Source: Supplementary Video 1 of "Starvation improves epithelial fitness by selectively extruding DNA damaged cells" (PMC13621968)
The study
The authors grow canine kidney epithelial cells (MDCKII) as confluent monolayers in culture, replace complete medium with a starvation medium, and test how the layer responds to nutrient loss and which signalling pathways are involved.

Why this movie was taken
It is part of the basic description of the starvation response. The cells are MDCKII in Hank's Balanced Salt Solution (HBSS, starvation); a separate movie shows cells in complete medium (fed). It is a single panel of label-free, widefield phase-contrast imaging, so there are no fluorescent markers and brightness reflects phase contrast only. The methods give a 20x objective for this kind of imaging. Images were taken every 10 min; 25 frames, with the printed clock (h:min) running from 00:00 to 04:00. No scale bar is visible in the frames supplied. In scoring such movies the authors distinguish cells that round up and divide from cells that leave the layer, and do not count cells already out of the layer at the start.

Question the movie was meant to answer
Does starvation change how often cells leave the monolayer over four hours, and if so, when?

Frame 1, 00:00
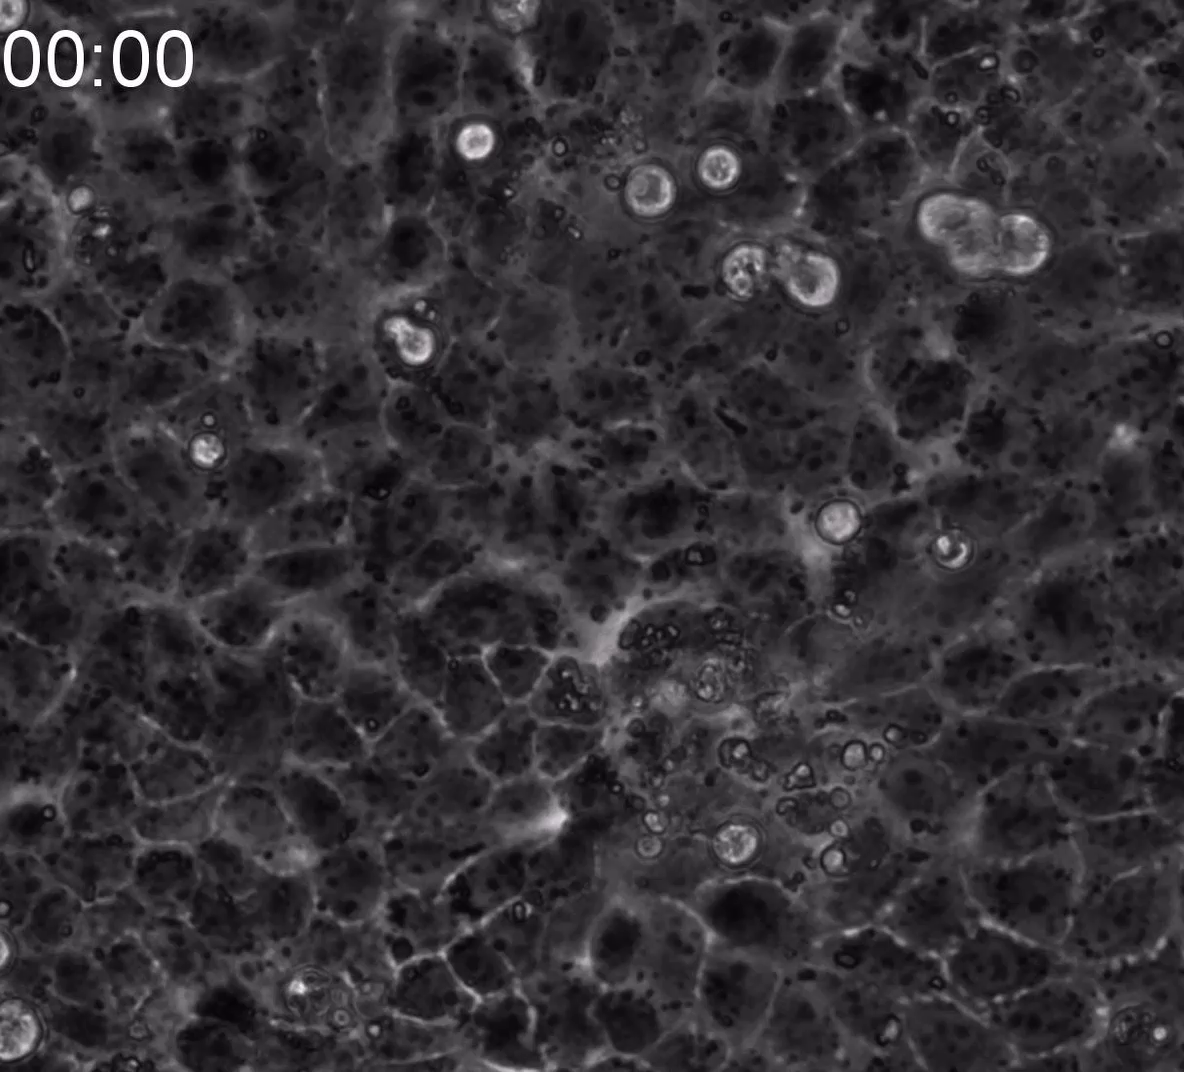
This MDCKII sheet is a confluent kidney epithelium, in which each cell adheres to its neighbours through E-cadherin junctions, tight junctions seal the apical side, and actomyosin beneath the junctions keeps the layer under tension. In such sheets, crowded, dying or otherwise unfit cells are normally removed by extrusion: the cell and its neighbours contract, the cell is squeezed out, usually apically, and the neighbours close beneath it, so the barrier holds. HBSS supplies salts and usually glucose, but no amino acids or serum growth factors. That should lower mTORC1 signalling and raise autophagy, and the experiment asks whether it also changes how often cells leave, and when.

At the start the layer is continuous, with close-packed polygonal cells meeting along thin bright borders and no open gap. Spread cells look dark and flat, while rounded cells are thick and refract strongly. About a dozen or more of these rounded cells are already present, singly or in clumps. Several look lobed or vacuolated, probably shed or dying, and vesicle-like remnants lie over the lower centre of the layer. The smooth, round ones could instead be mitotic, which one frame cannot settle. These cells are the baseline, not a starvation response; only cells that leave from now on count.

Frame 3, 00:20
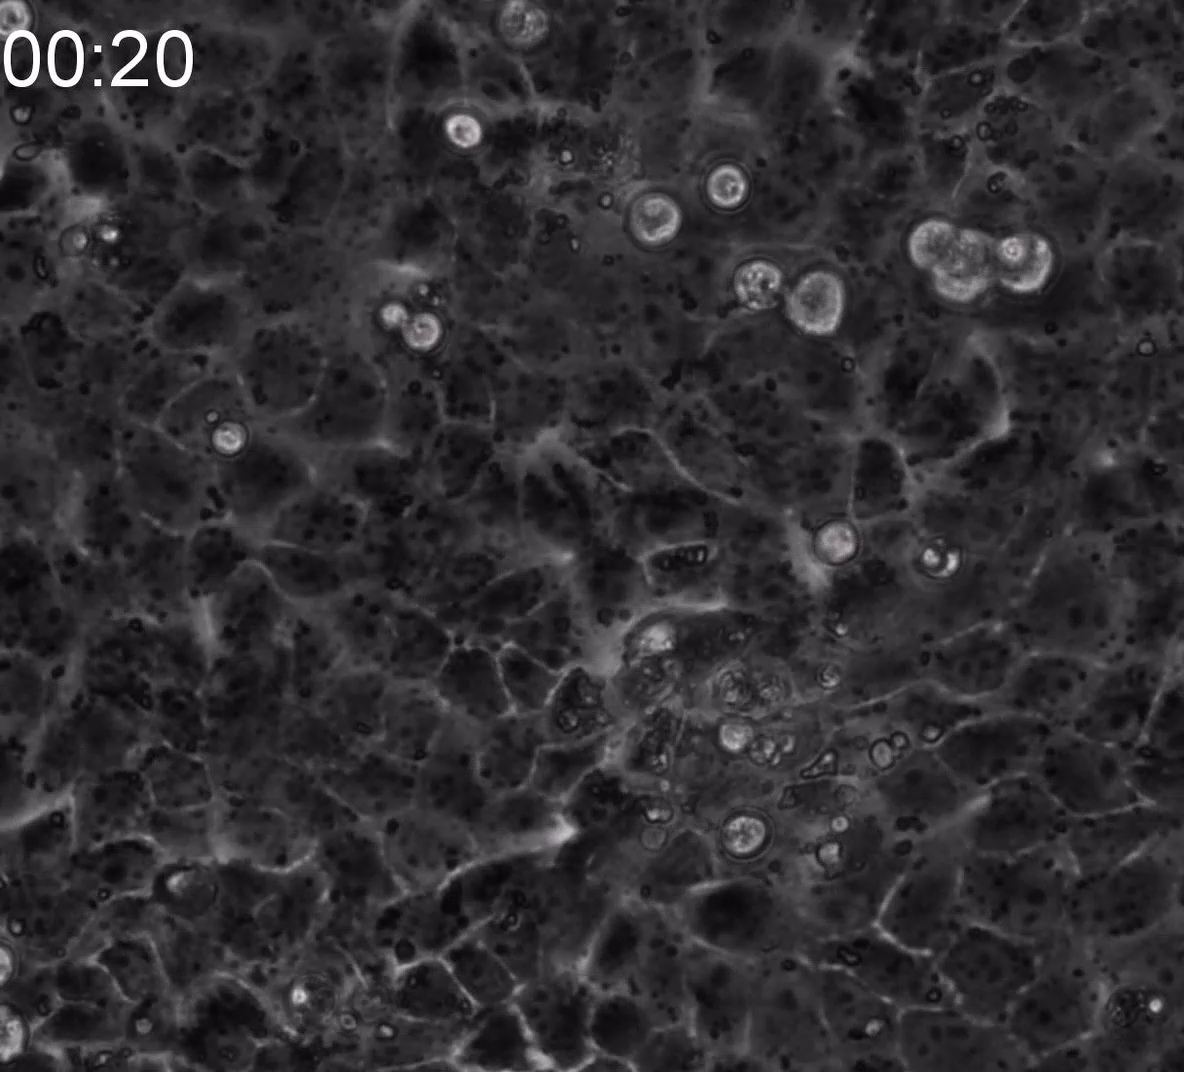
The sheet stays sealed through the first 20 minutes, and no cell can be followed convincingly from a flat, junction-bound state to a detached one. Within it, cells are shifting and changing shape: several borders are sharper, and one cell group right of centre has gained bright, bowed margins. Actomyosin-driven remodelling could explain this, since thicker cell edges refract more, but a small focus change would also sharpen borders.

Most of the rounded cells present at the start persist, drifting slightly, and none has visibly respread as two daughters. That favours already shed cells, although 20 minutes is too short to exclude mitosis. One lobed body has resolved into two separate spheres, more like a fragmenting dying cell or two parting cells than a new exit.

The clearest activity is in the remnant-rich patch at lower centre, where compact bright bodies have appeared. A cell may be rounding there, but shifting debris could look the same, so this is only a candidate extrusion.

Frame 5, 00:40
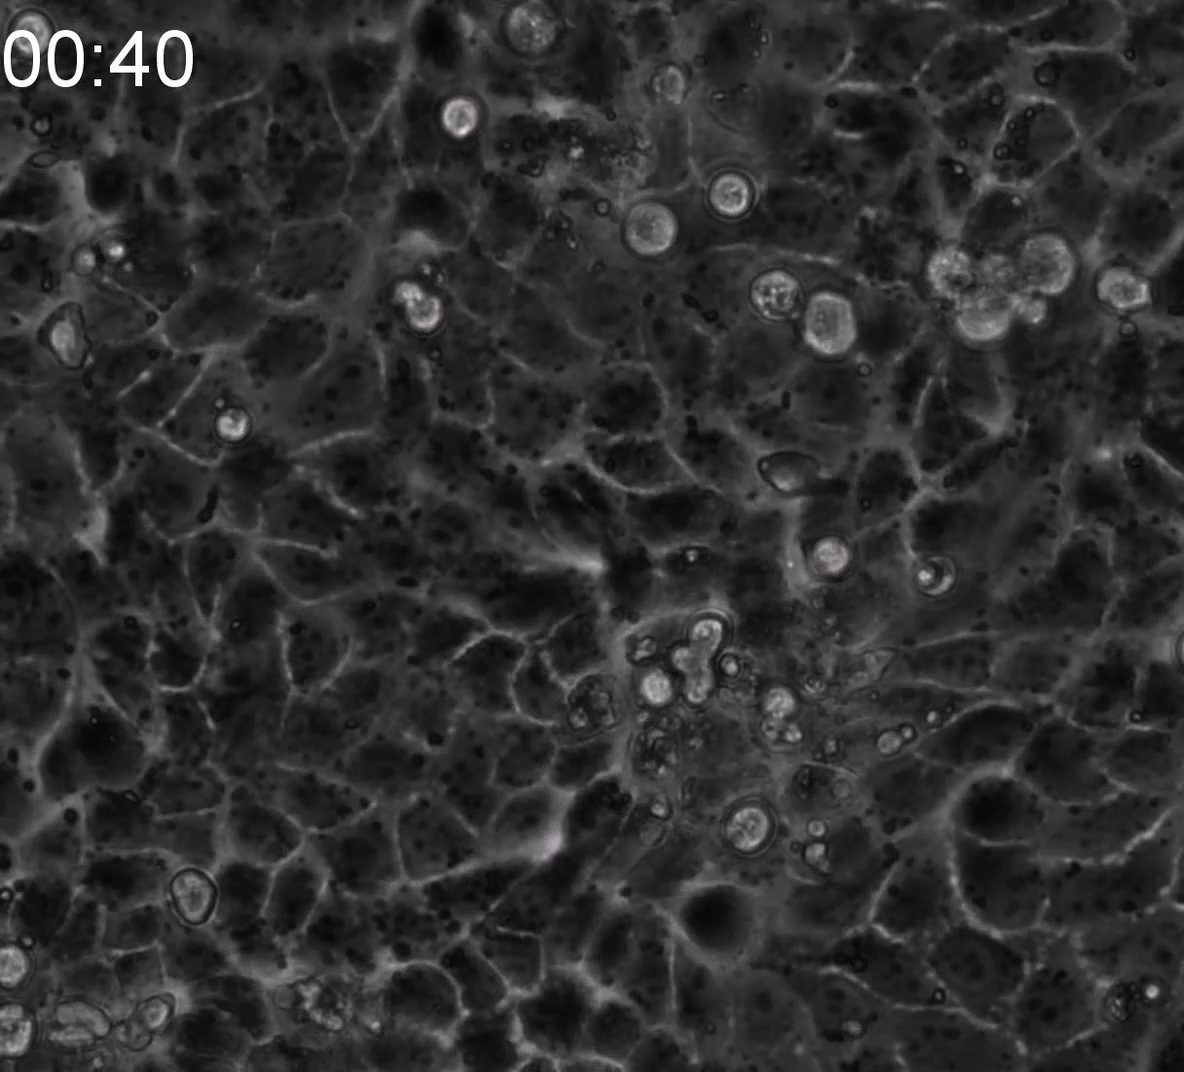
Cells now appear to be leaving the layer at several separate sites, the first convincing wave of exits. At lower left, a cell that was only faintly raised at 00:20 became a bright, lobed body by 00:30 and a compact oval by 00:40. Right of centre, a dark cell within the sheet gave way to a raised, lens-shaped body within ten minutes. The candidate in the remnant-rich patch is strengthened: it emerged as an elongated body, then became lobed.

These irregular, blebbed shapes suit cortical contraction during extrusion better than smooth mitotic rounding, and no daughter pair is seen. Bodies that appeared in a single step, such as the one beside the large clump, could have drifted in.

No hole opens, so neighbours are probably closing in as cells leave. The scattered, nearly simultaneous onset suggests a layer-wide trigger, possibly nutrient loss, but the medium change itself could contribute. Phase contrast cannot show whether these cells are alive.

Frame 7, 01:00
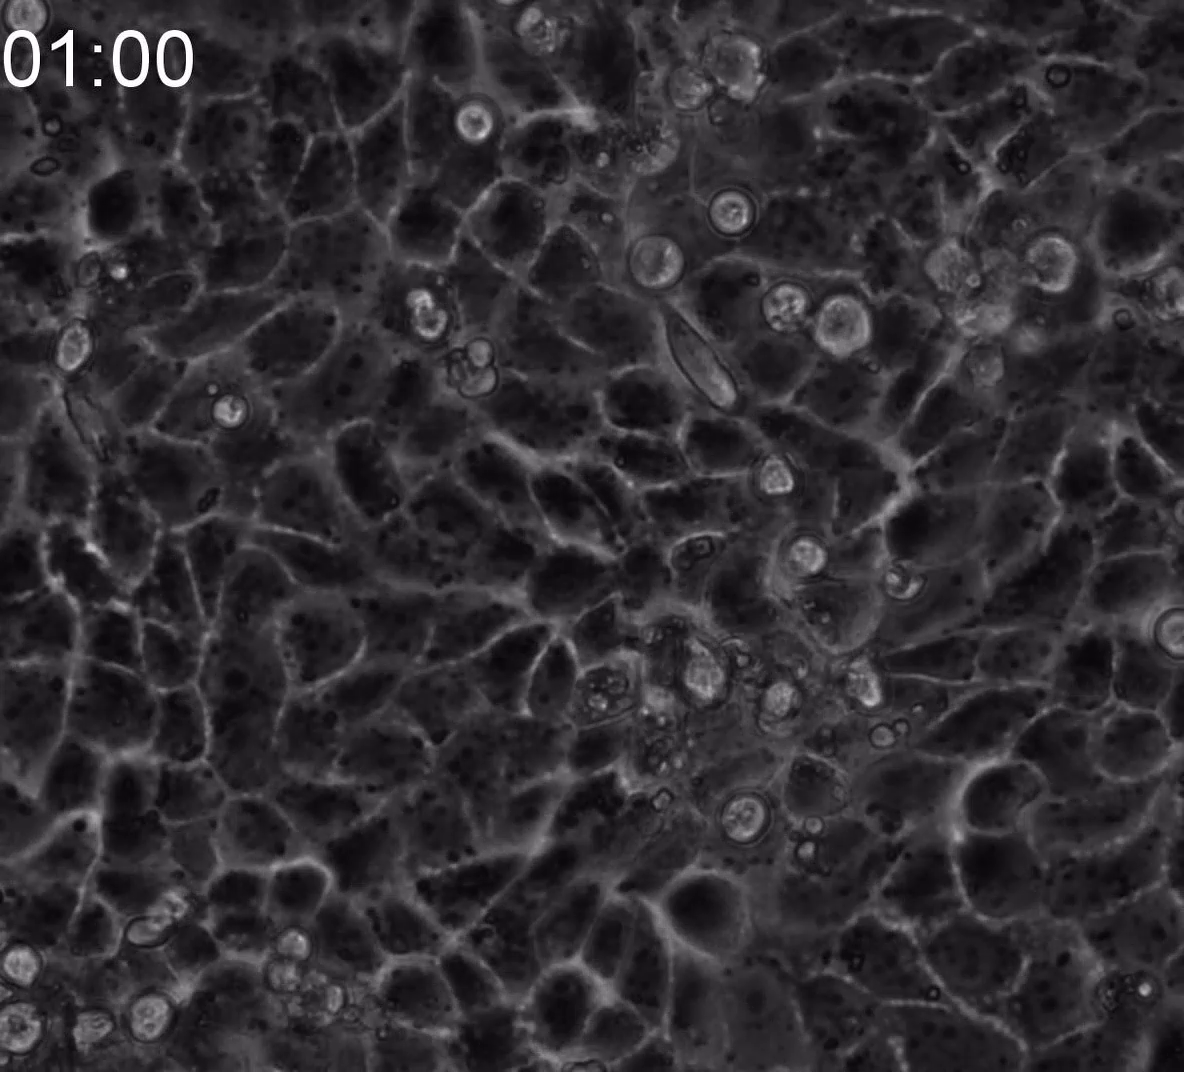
Cells keep leaving the layer, and the stages of exit are now clearer. The lens-shaped cell right of centre contracts to a small oval by 00:50 and a compact, irregular body by 01:00, consistent with actomyosin squeezing it out. Above it, a cell darkens and narrows between its neighbours by 00:50, then rises as a refractile spindle. It is probably being compressed laterally before extrusion, but it has not clearly detached. Near the top, a faintly raised cell becomes a bright, lobed body, and another compacts beside the remnant patch.

Near the lower left, a granular body resolves into several spheres. These could be apoptotic fragments or large blebs still joined to one cell, and outlines alone cannot separate the two. The three-lobed body left of centre appears in one step and could have drifted in.

Several smooth round baseline cells have lasted an hour without dividing, further weakening a mitotic explanation. Borders look sharper widely, suggesting tighter packing, tension or slight cell shrinkage, although focus could contribute. In MDCKII sheets, borders brighten in phase contrast for some minutes around a cell that is losing water before it extrudes (PMC12571905), but here the brightening is widespread. No gap opens, so the neighbours appear to keep pace with the losses.

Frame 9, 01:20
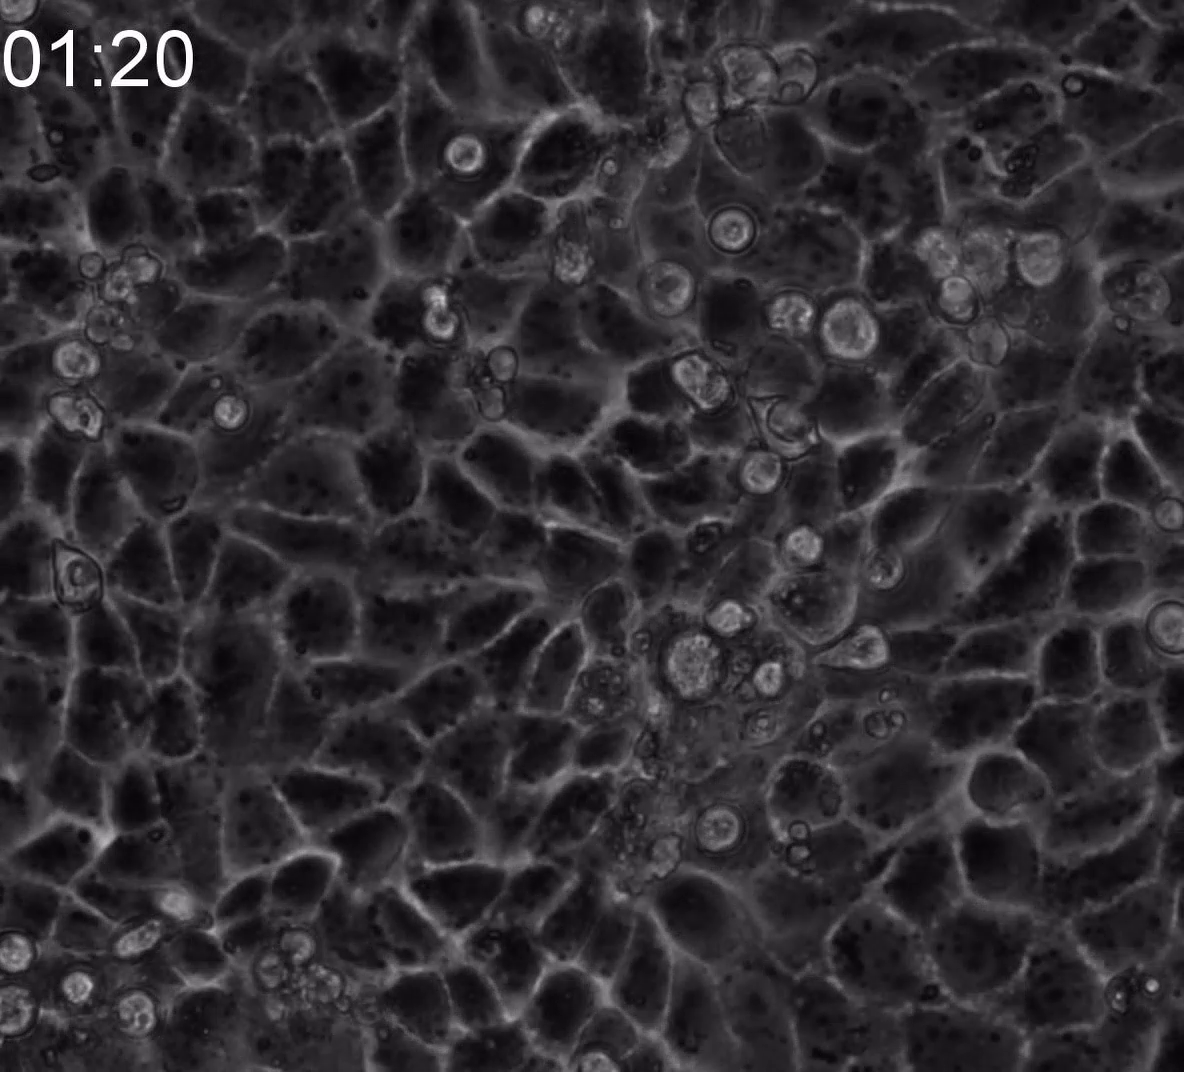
Extrusion is continuing at new sites, and the squeezed spindle cell above the earlier lens-shaped exit now supports the compression reading: it shortens to a refractile oval by 01:10 and a compact, lobed body by 01:20. A faint, narrow cell near the left margin follows the same course. Together they suggest that lateral squeezing and rounding take roughly 20 to 30 minutes, probably through actomyosin contraction in the cell and its neighbours.

The earlier lens-shaped cell has relaxed into a smoother sphere, as expected once junctional pulling ends. Other cells seem caught midway: an angular, crescent-like body has risen beside the spindle cell's site, and a cell near the remnant patch has drawn into a teardrop, its tail possibly a remaining adhesion.

At upper left, a growing cluster of small spheres could be heavy blebbing or fragmentation, although drifting debris could contribute. The sheet remains closed around these exits, and no rounded cell clearly divides.

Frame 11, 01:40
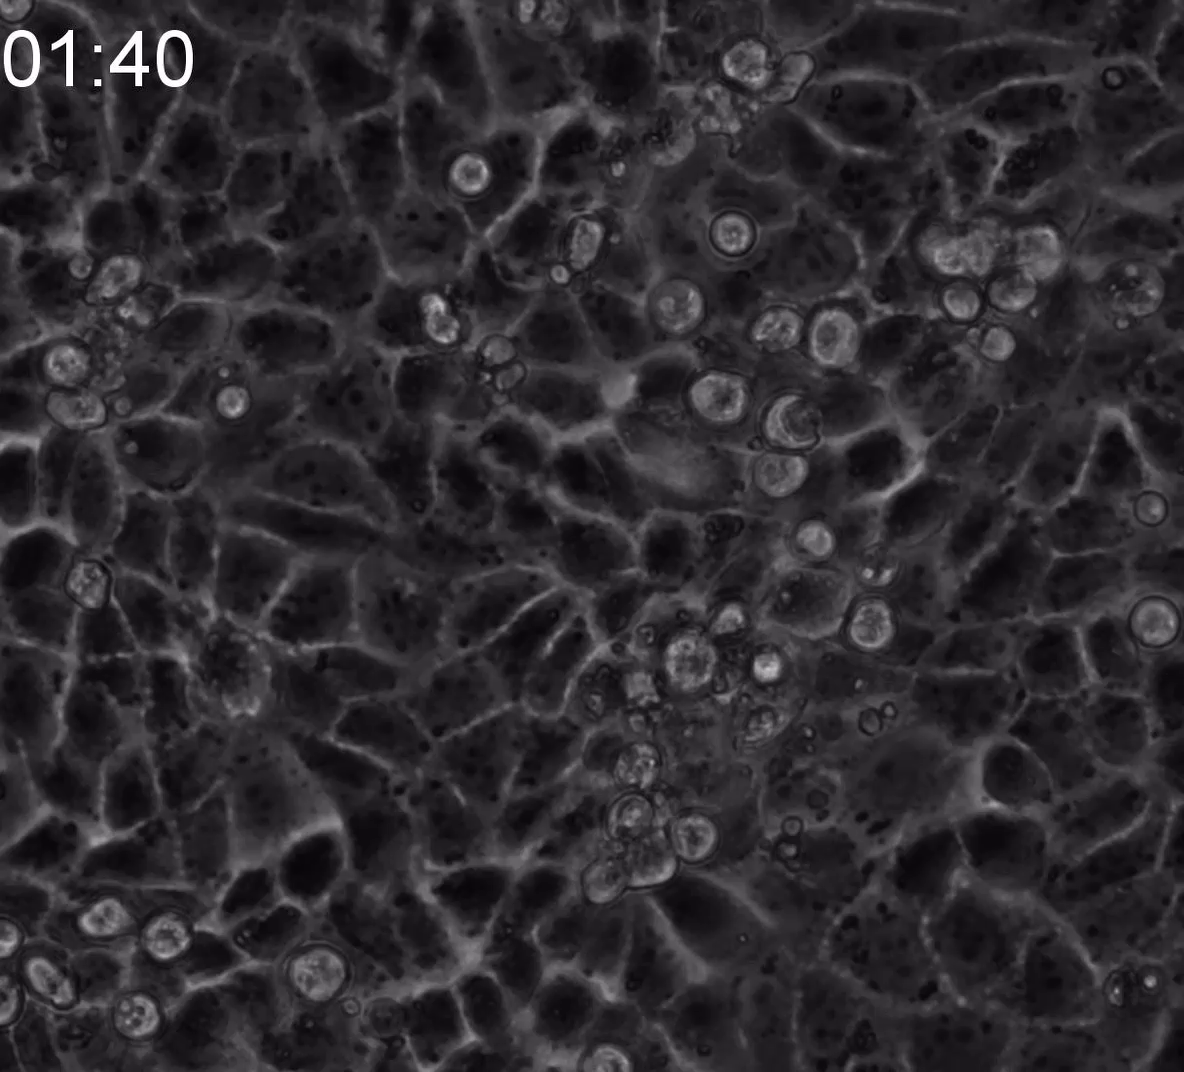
Cells are still leaving, and several that blebbed on the way out are now settling into single rounded bodies. The teardrop cell keeps its tail at 01:30 but is a smooth oval by 01:40, so its last adhesion has probably let go. The angular cell near the left margin contracts to a compact body.

Inside the sheet to its lower right, a new exit probably begins: a cell is dark and smooth at 01:30, then granular with a bright, blebbed edge ten minutes later. Blebbing this abrupt suggests high cortical tension.

The lower-left spheres give way to one large granular body by 01:30, so they were more likely blebs that actomyosin pulled back in than apoptotic fragments, unless another cell drifted there. At lower centre, where a granular, ragged patch appeared at 01:20, lobes become larger rounded bodies. The upper-left cluster has yielded one larger oval, but many small spheres remain, so some fragmentation is still possible there.

No gap opens. A broad, blurred cell area beside the former spindle site may be neighbours spreading to seal it.

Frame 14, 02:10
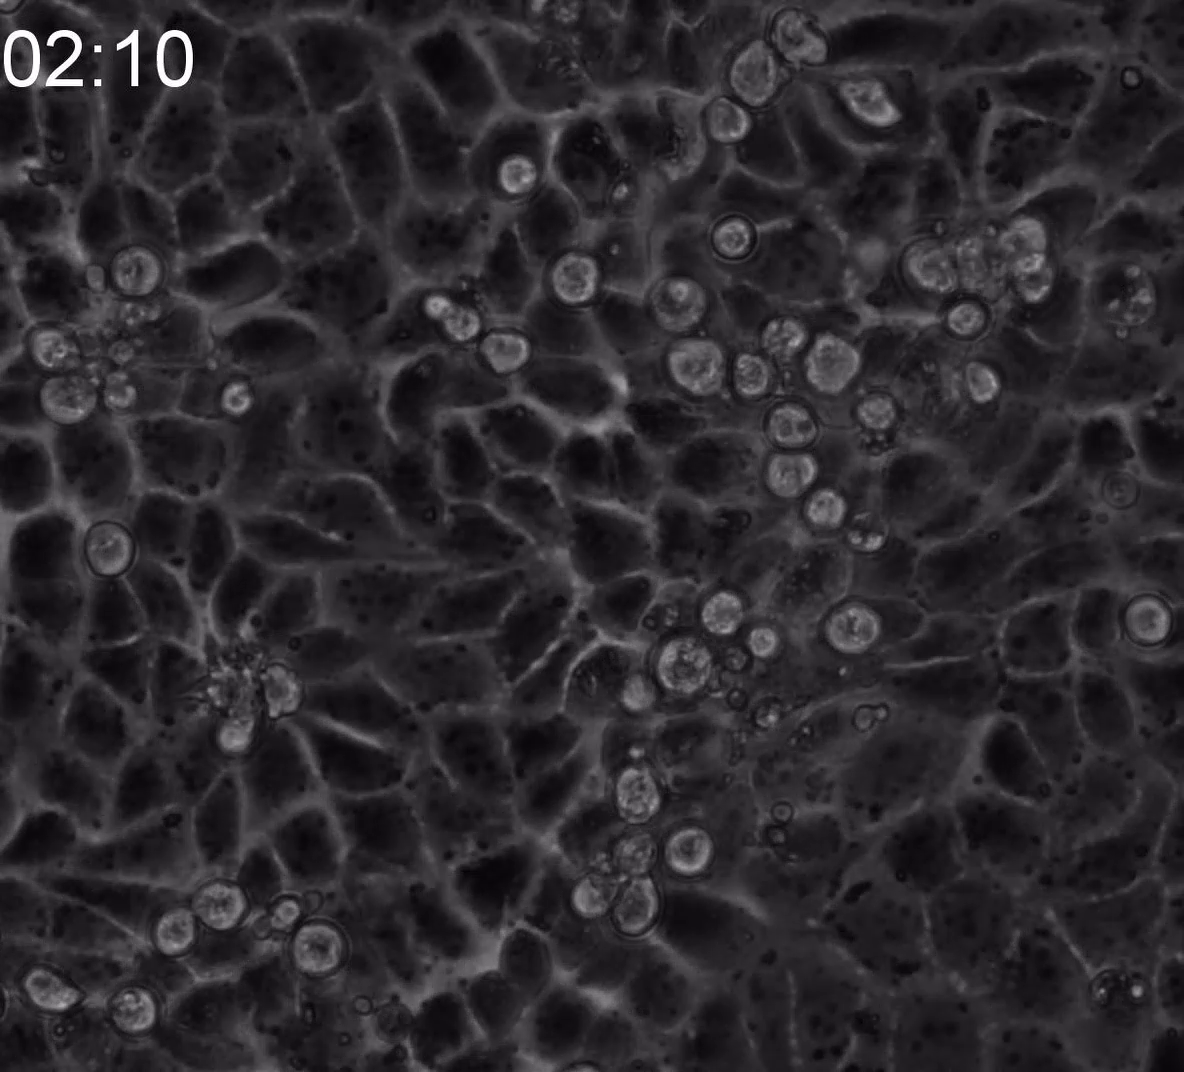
The layer is still losing cells, and two full exits can now be followed. Right of centre, a cell that was flat and dark at 01:40 becomes a granular, blebbed body by 01:50, a cluster of lobes by 02:00 and a small sphere with lobed remnants beside it by 02:10. Such fast change fits strong cortical contraction; the remnants may be shed material or blebs still joined to the cell. The granular cell in the left of the sheet also rises, as a smooth oval with a heavily lobed mass against it by 01:50, and becomes several bodies around a spiky, irregular remnant by 02:10. That could be death with fragmentation, or violent blebbing of one or two cells that are still partly anchored.

Smaller lobed bodies emerge beside the older central exits and at lower left, and a spindle-shaped one near the top, probably more cells leaving, although drift is possible. The crescent-shaped and left-margin bodies have rounded smoothly, as expected after junctional pulling ends.

The broad blurred area I suggested was neighbours spreading became ordinary flat cells within ten minutes; it may only have been a transient bulge. The sheet still shows no gap, and no rounded cell clearly divides.

